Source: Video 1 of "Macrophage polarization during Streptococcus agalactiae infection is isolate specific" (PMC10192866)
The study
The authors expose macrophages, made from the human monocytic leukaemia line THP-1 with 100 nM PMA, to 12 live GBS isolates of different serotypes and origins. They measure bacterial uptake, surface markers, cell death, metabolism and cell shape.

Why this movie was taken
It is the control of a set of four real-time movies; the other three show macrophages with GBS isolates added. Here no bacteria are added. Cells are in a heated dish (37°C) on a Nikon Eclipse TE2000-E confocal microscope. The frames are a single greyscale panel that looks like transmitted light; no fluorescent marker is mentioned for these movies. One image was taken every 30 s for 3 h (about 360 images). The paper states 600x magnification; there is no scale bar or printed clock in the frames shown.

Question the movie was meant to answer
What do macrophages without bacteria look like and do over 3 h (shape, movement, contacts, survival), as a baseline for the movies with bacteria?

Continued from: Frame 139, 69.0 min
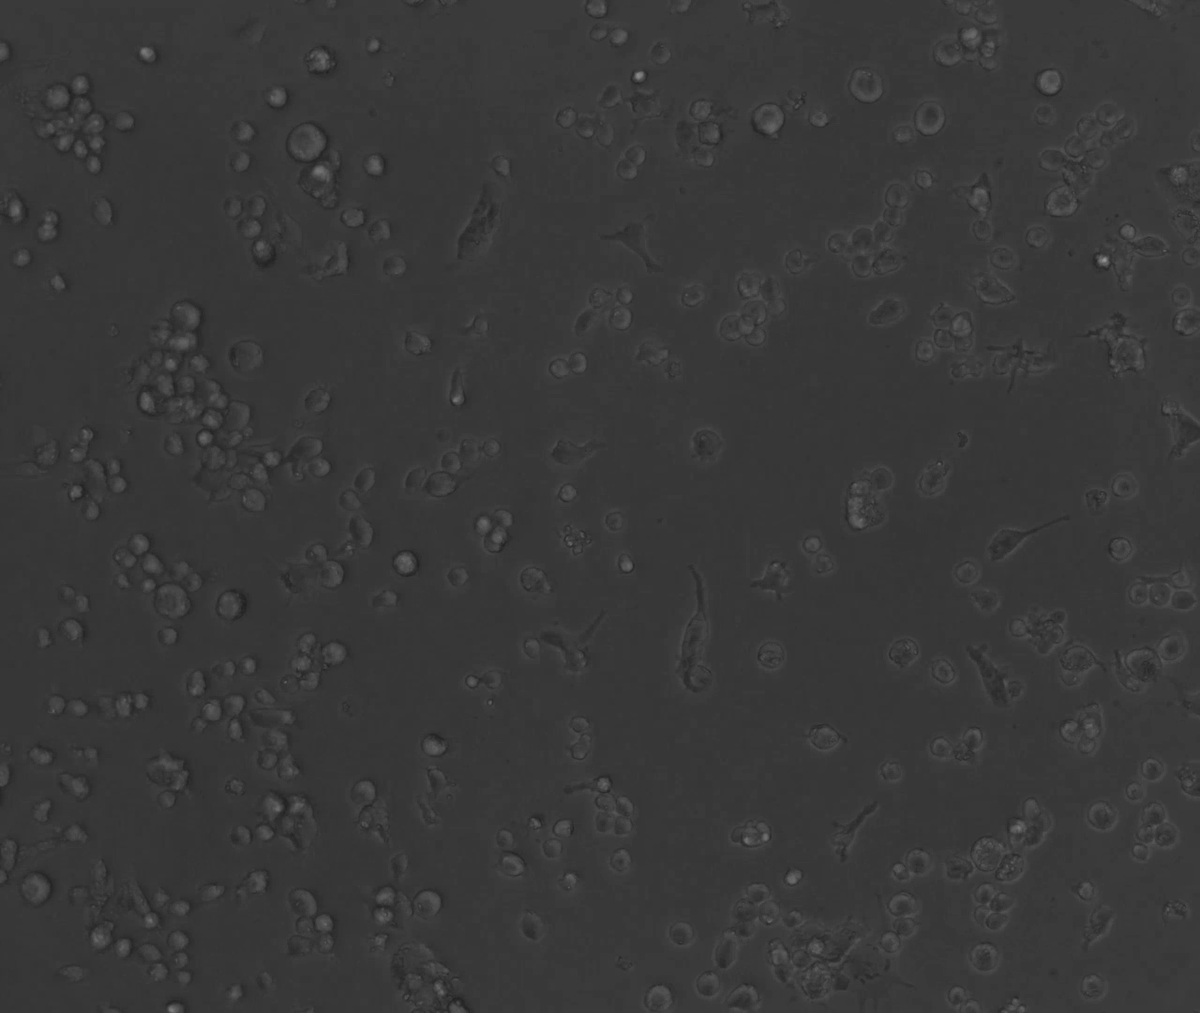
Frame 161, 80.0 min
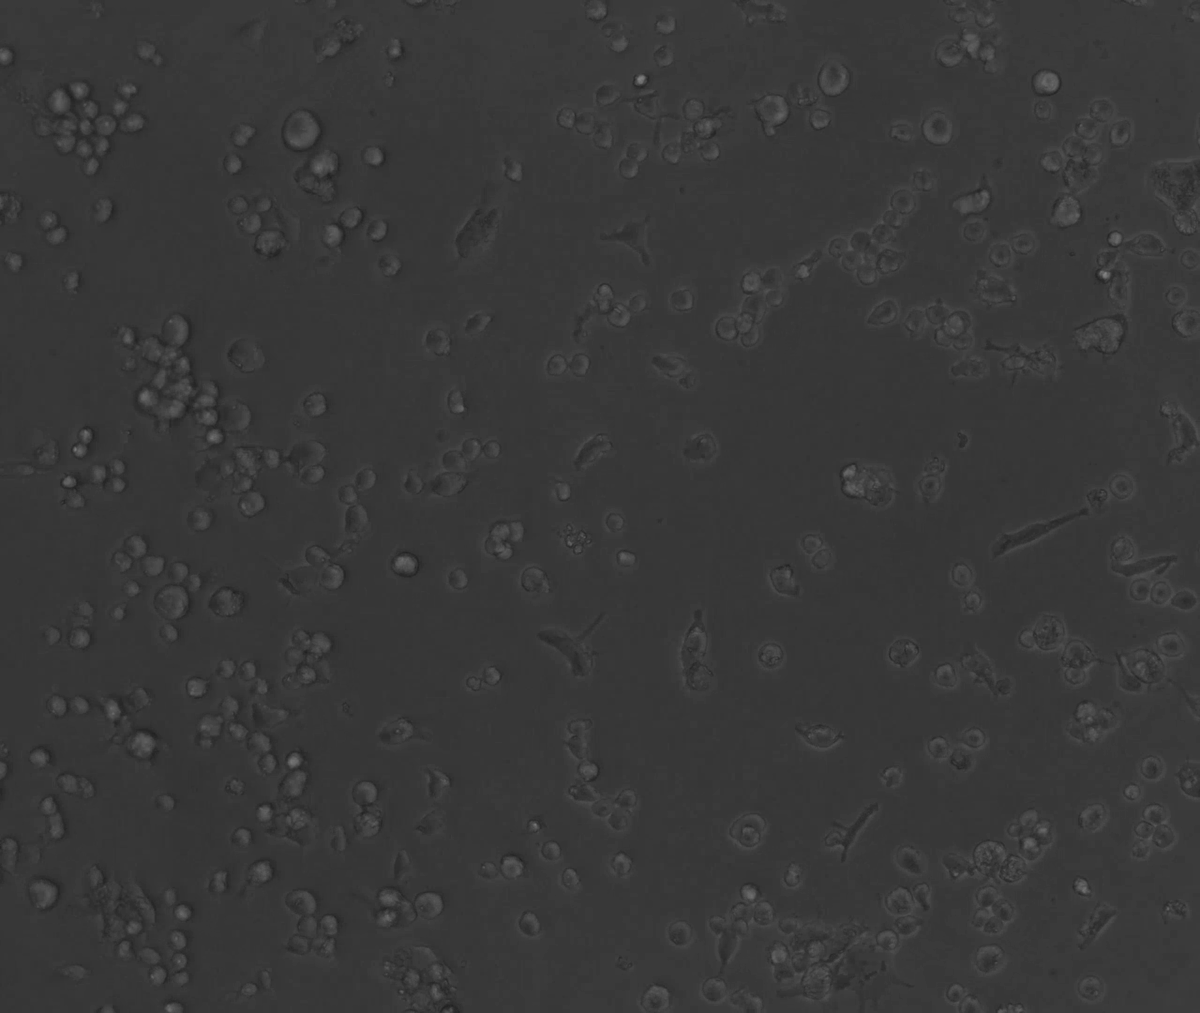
Long-held processes in the uninfected macrophages are now being given up or reworked, so their anchorage is durable but not permanent. The tall mid-field spindle starts to draw down its upper process at about 73 min, has lost roughly half of it by 75.0–76.0 and is left with a stub by 80.0, probably as adhesions release under myosin contraction; its lower contact holds meanwhile. Below the upper-right clusters, the cell beside the sideways strip rounds up by 71.0–72.5, then alternates between ragged and rounded shapes every minute or two and lies against the strip as a broad lobed body at 80.0. The strip is covered rather than clearly withdrawn.

Farther down, a tailed macrophage does the reverse of retraction: its body thins into a long spindle from about 73 min, and its tip, fixed until then, advances to a small ragged neighbour by about 78. This is consistent with polarised protrusion and flow of the body along an anchored process.

The granular group's round neighbour presses into a shared outline by 74.5, is distinct again at 76.0–78.5 and is hidden again at 80.0. Repeated covering and uncovering favours overlap over completed engulfment. The small bright cell near the right edge remains compact and intact, so its fate is still open. No clear lysis is seen.

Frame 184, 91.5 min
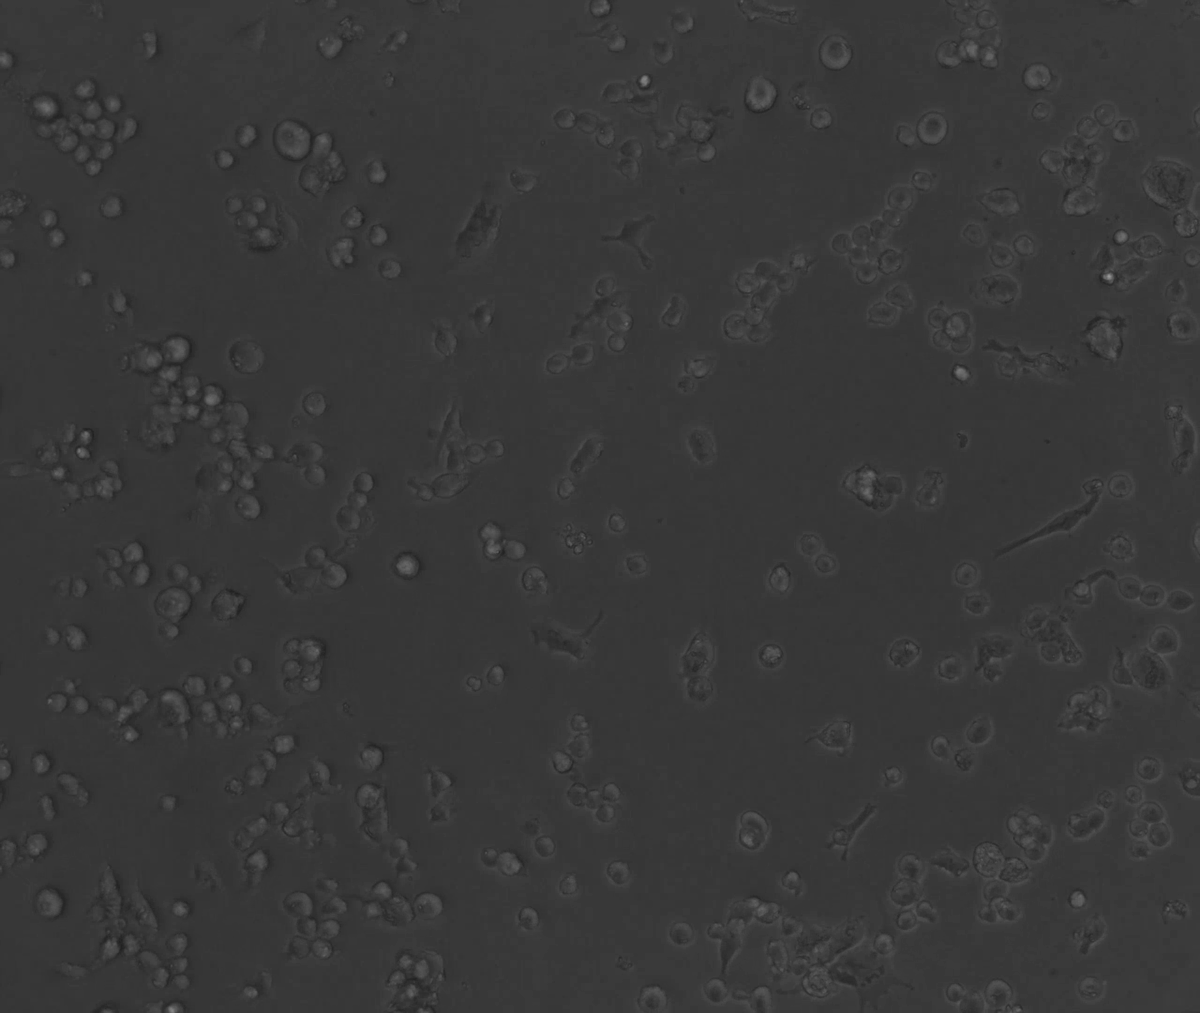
The uninfected macrophages now give their clearest sign of crawling. At lower left, a large, bright rounded cell becomes lobed, elongates by 86.0 min and travels steadily, more than a body width in all, to a loose row of round cells. Gradual progress with continual reshaping favours actin-driven crawling over drift.

Right of mid-field, the long spindle's bulk moves from its far end toward the contacting tip, leaving a tapered tail. This fits the contraction-driven pull suggested earlier, but the tail end has barely moved, so cytoplasm may have shifted without full translocation.

Compact cells also keep their capacity to spread. One small cell below the upper-left clusters stays compact until 84.0, is a thin spindle by 86.0, and contacts a small group by 89.5. A pointed cell farther down does the reverse, rounding by 86.0 and shifting toward neighbours.

A bright kidney-shaped cell among the upper-right clusters flattens, so its brightness probably reflected thickness rather than death. No clear lysis is seen.

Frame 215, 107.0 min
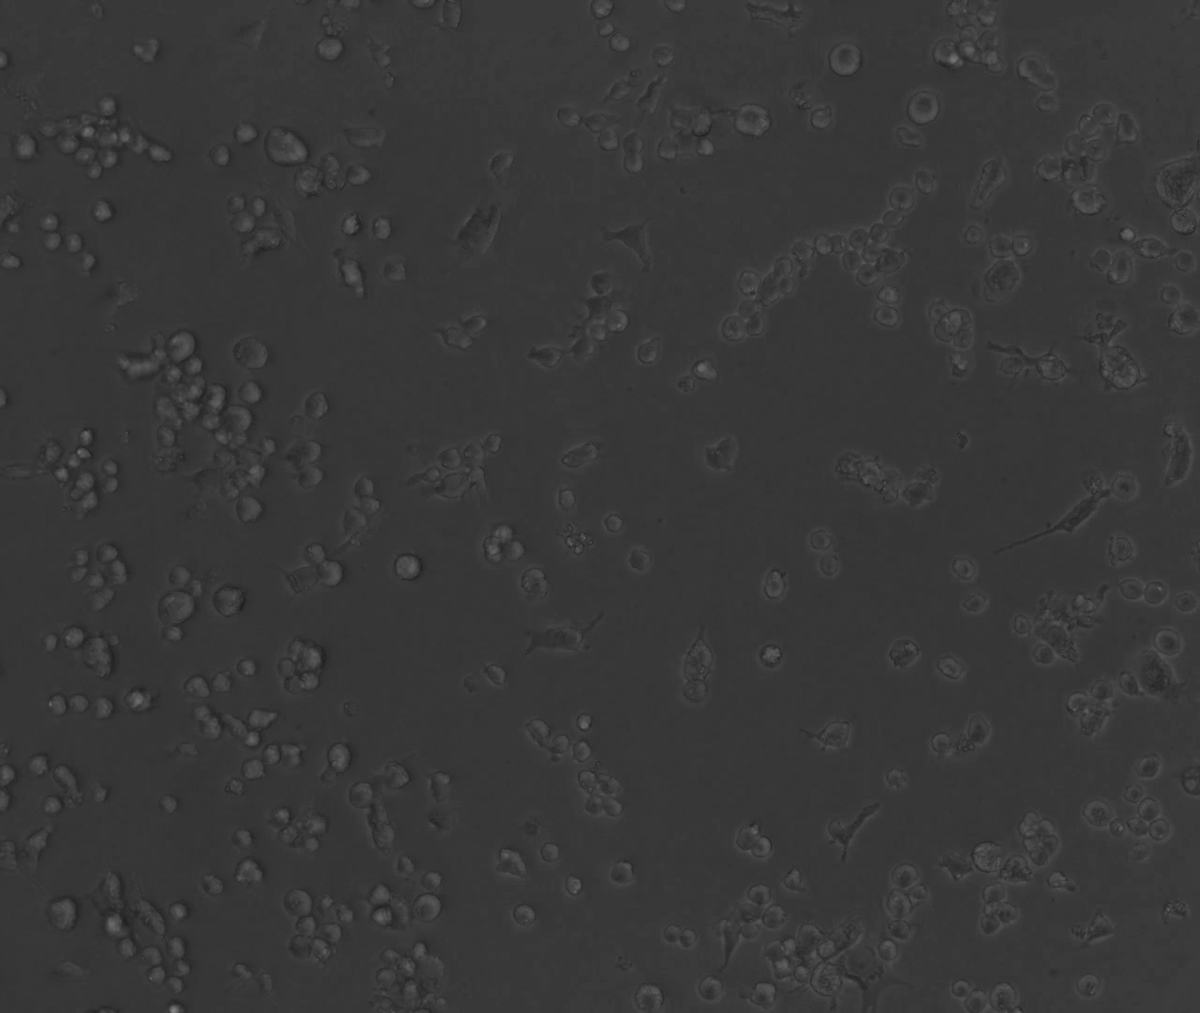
The uninfected macrophages show stronger evidence of sustained crawling. At lower left, the large cell that reached the row of round cells leaves it and moves steadily about two to three body widths to another cell. It goes from arched to lobed to compact while the row holds position, so cycles of protrusion, adhesion and contraction explain this better than drift.

The granular group right of mid-field now unpacks. Between 94.5 and 96.5 min it strings out into several separate bodies and its brightness falls sharply, just as a dark neighbour stretches out and touches it at 95.5. The bright inclusion-like bodies were therefore mostly stacked cells whose overlap made them thick.

Movement also links groups: two upper-right clusters become one chain at 107.0, and a large, smooth round cell joins the upper-middle cluster by a thin bridge. The long spindle gathers its body toward the contacting end while its tail tip stays put, favouring internal redistribution. In the lower-left row, two small cells distinct at 99.5 overlap into one bright, lumpy body by 103.5, so stacking explains it better than death.

The small bright cell near the right edge fades from about 93.5 min and small fragments lie in its place by about 98, so it probably died after condensing.

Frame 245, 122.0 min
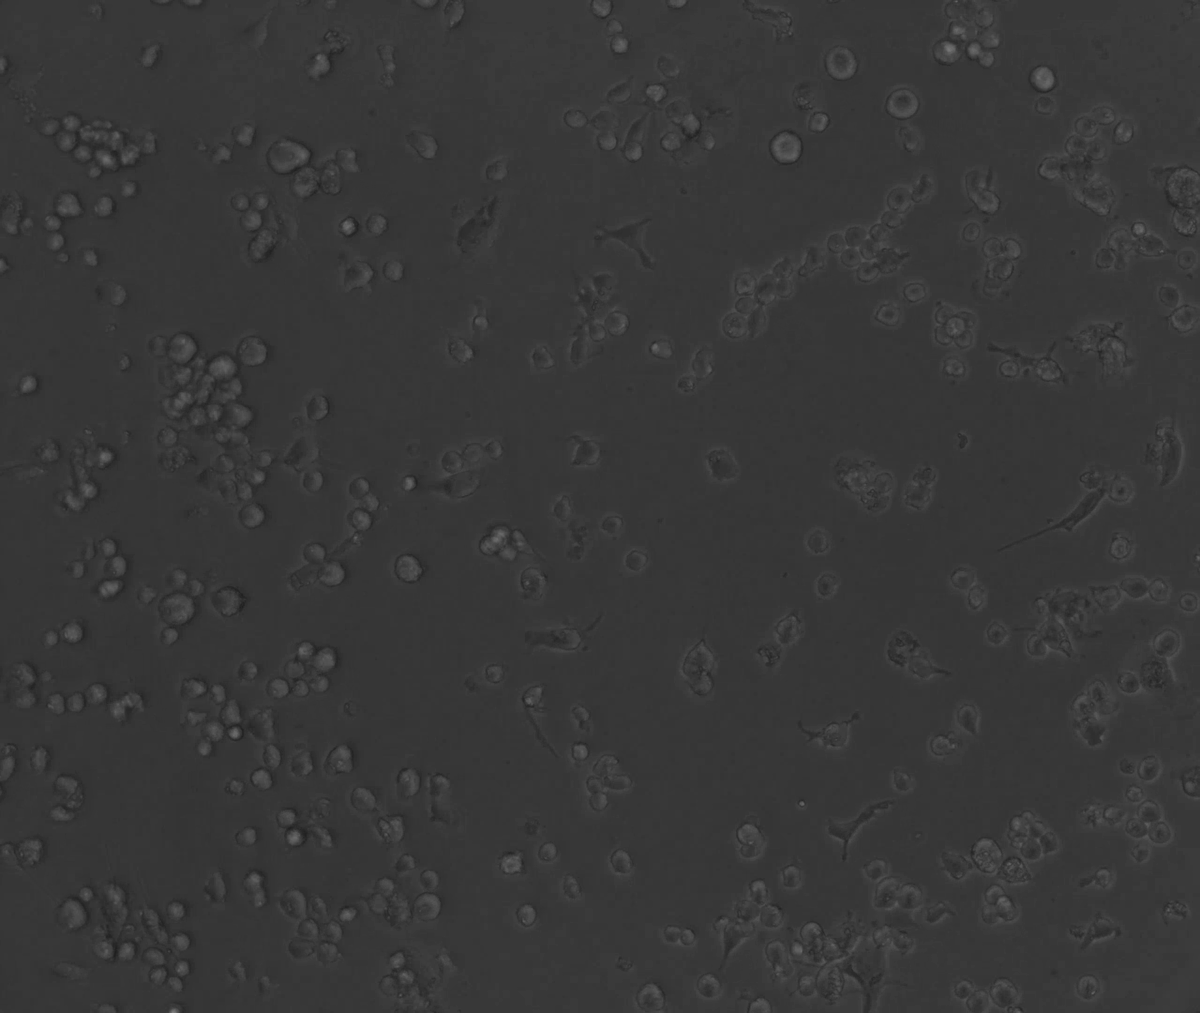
Two uninfected macrophages die close together. Below and right of the mid-field spindle, a round cell almost motionless for minutes collapses between 113.5 and 114.5 min into a dark, granular remnant that then stays fixed. Nearby, the still, sharp-edged cell that had blebbed earlier loses its bright rim from about 110 and is a flat, dark ghost by about 117. Loss of height and contrast suggests that their membranes failed, though no dye tests this.

Other cells crawl. At lower left, the same large granular cell reshapes from about 112 and slides past the row of round cells, ending beyond its far end by 122.0 while the row barely shifts. The row's bright, lumpy body resolves into two touching cells by 111–114, so overlap explained it.

Contacts also form and fail. The smooth round cell that had bridged to the upper-middle cluster eases away as a bright sphere, and the granular group right of mid-field separates from its neighbour. Below centre, a cell body shifts away from its group by 117 and draws out a long thin process whose far tip stays put. Among the upper-right clusters, an elongated cell spreads, then gathers into a compact body by 117 with a thin process left standing. The long spindle's tail tip still holds.

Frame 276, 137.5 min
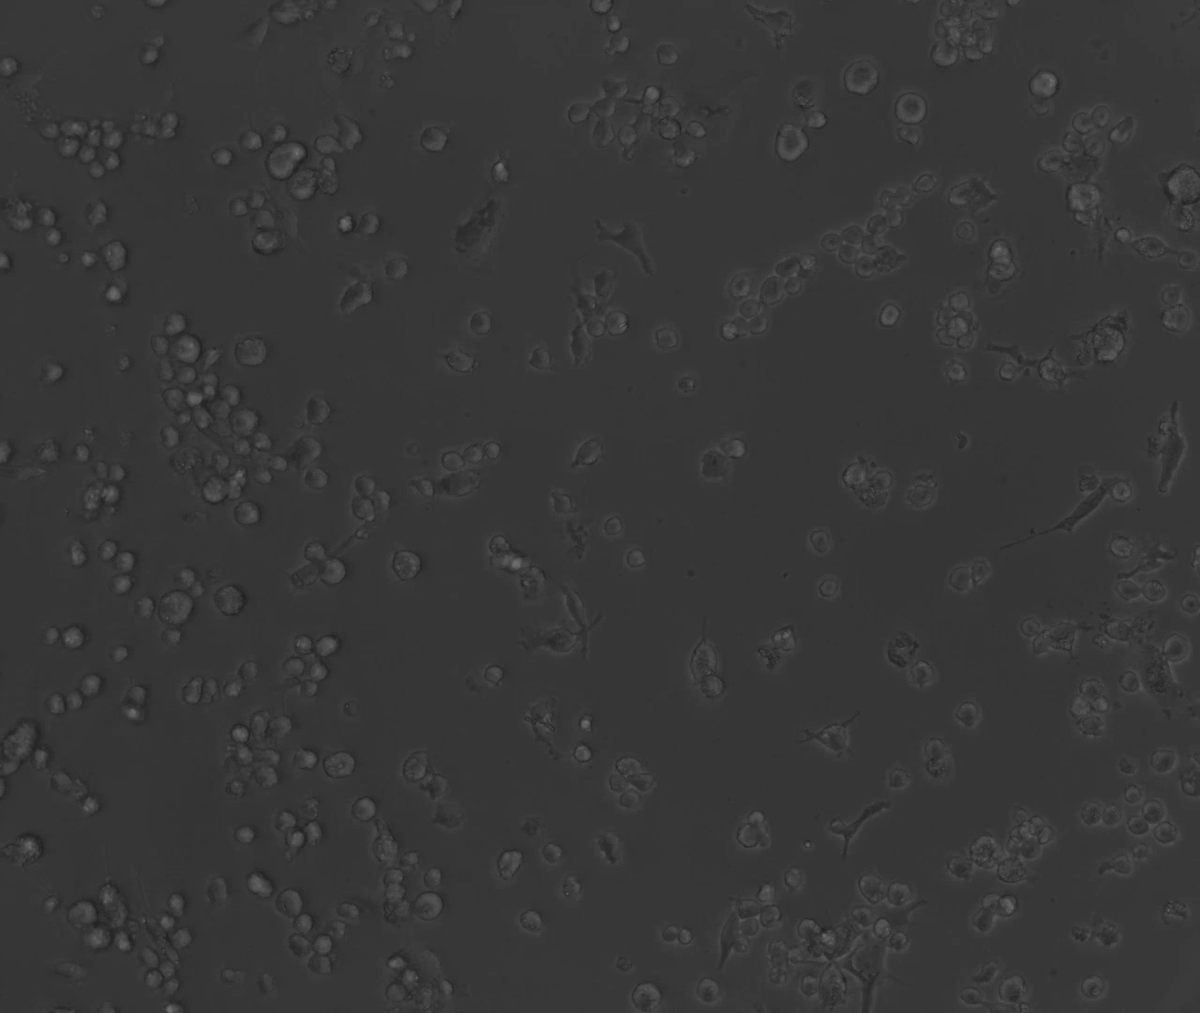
The uninfected macrophages are still converting between compact and polarised forms, and they redistribute between groups. A spindle that lay curled beside the bright mid-field group straightens by about 130.0 min, then shifts away and lies across the polarised cell below at 137.5; actin-driven elongation and crawling would explain this. At the right, a curved granular cell straightens into a spindle with a long upper process. A large upper-right cell leaves its cluster, touches small cells by 127.0 and is round and bright by 130.0; a dark, pointed spindle below it at 137.5 is probably one of those small cells rather than its tether.

At lower left, one cluster splits by 132.5 into a short row and a lower group. The large granular crawler continues gradually down the left edge while a nearby row stays put, so its movement is persistent.

Below centre, the cell with the long thin process stops advancing. Its body rounds, then turns ragged from about 130, with stiff-looking projections, while the process shortens little and its far tip hardly moves. Its rear never released; failing contraction, local blebbing or early decline could explain the stall. The long spindle's tail persists, and no new collapse is certain here.

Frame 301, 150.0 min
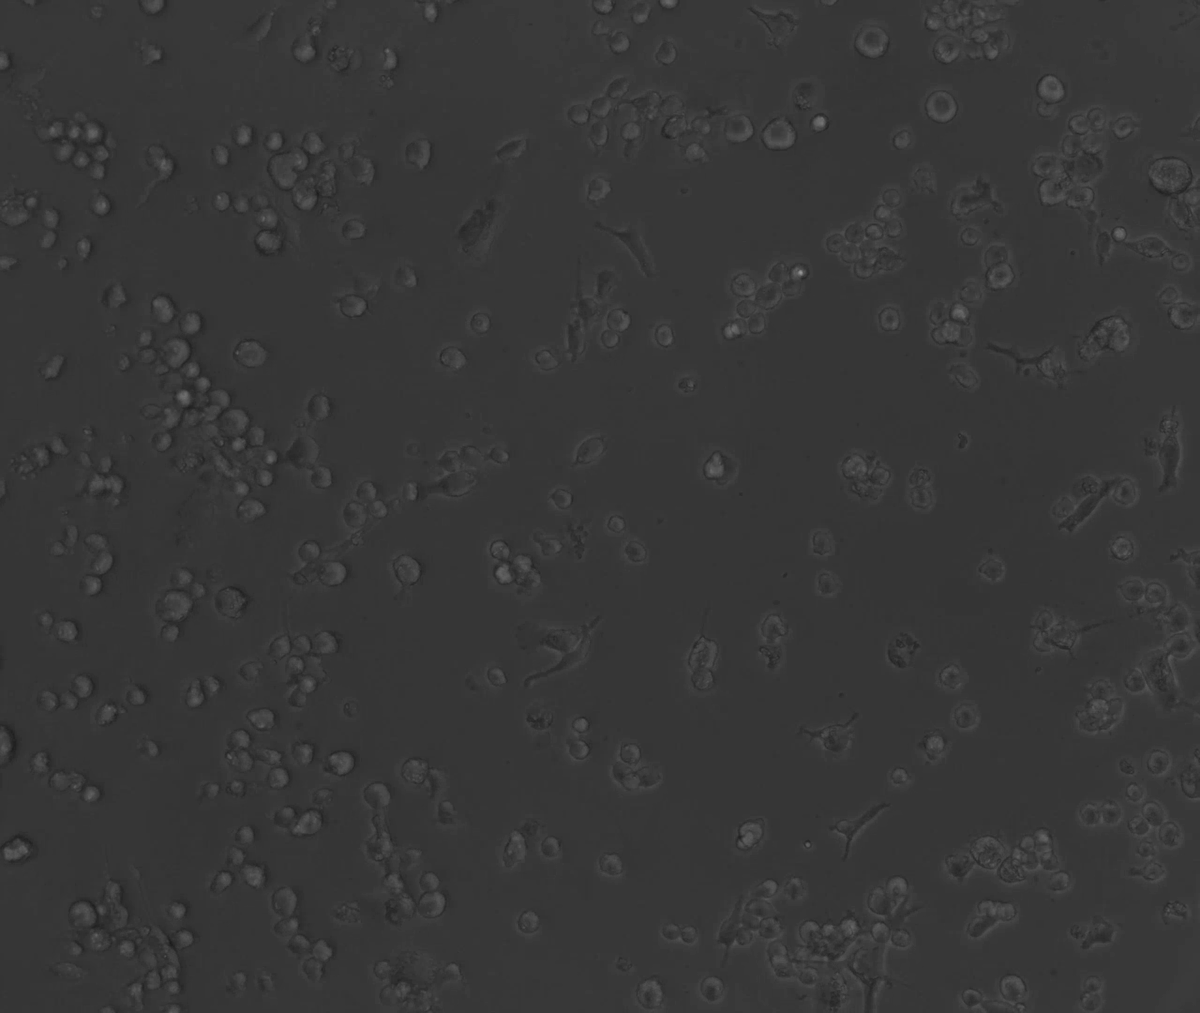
Another uninfected macrophage fails. Below centre, the cell with the long thin process is almost motionless from about 143 min; then between 148.5 and 150.0 its process breaks up and its body collapses to a flat, dark, granular patch. A sudden loss of height and contrast fits rupture after adhesion and contraction had stopped, rather than slow rounding. At the bottom edge, a large oval cell likewise loses its outline between 137.5 and 144.5 and leaves a low-contrast residue.

Other long-lived adhesions fail in a living cell. Right of mid-field, the long spindle holds its thin tail until about 142.5, then loses most of it between 143.5 and 145.5 and has a blunt, forked end by 150.0, while its body keeps position against the round neighbour. Probably the tip releases under myosin contraction, but this brings little forward travel.

Elsewhere cells keep spreading and making contact. A round cell near the upper-middle cluster shifts until it lies between the cluster and a large smooth cell. The mid-field polarised group, with its overlying spindle, becomes forked with a long curved arm. The large ragged cell below the upper-right clusters is compact by about 143, then lobed again at 150.0, pressed against a small ragged neighbour. The rounded upper-right cell moves away, leaving the flat spindle in place.

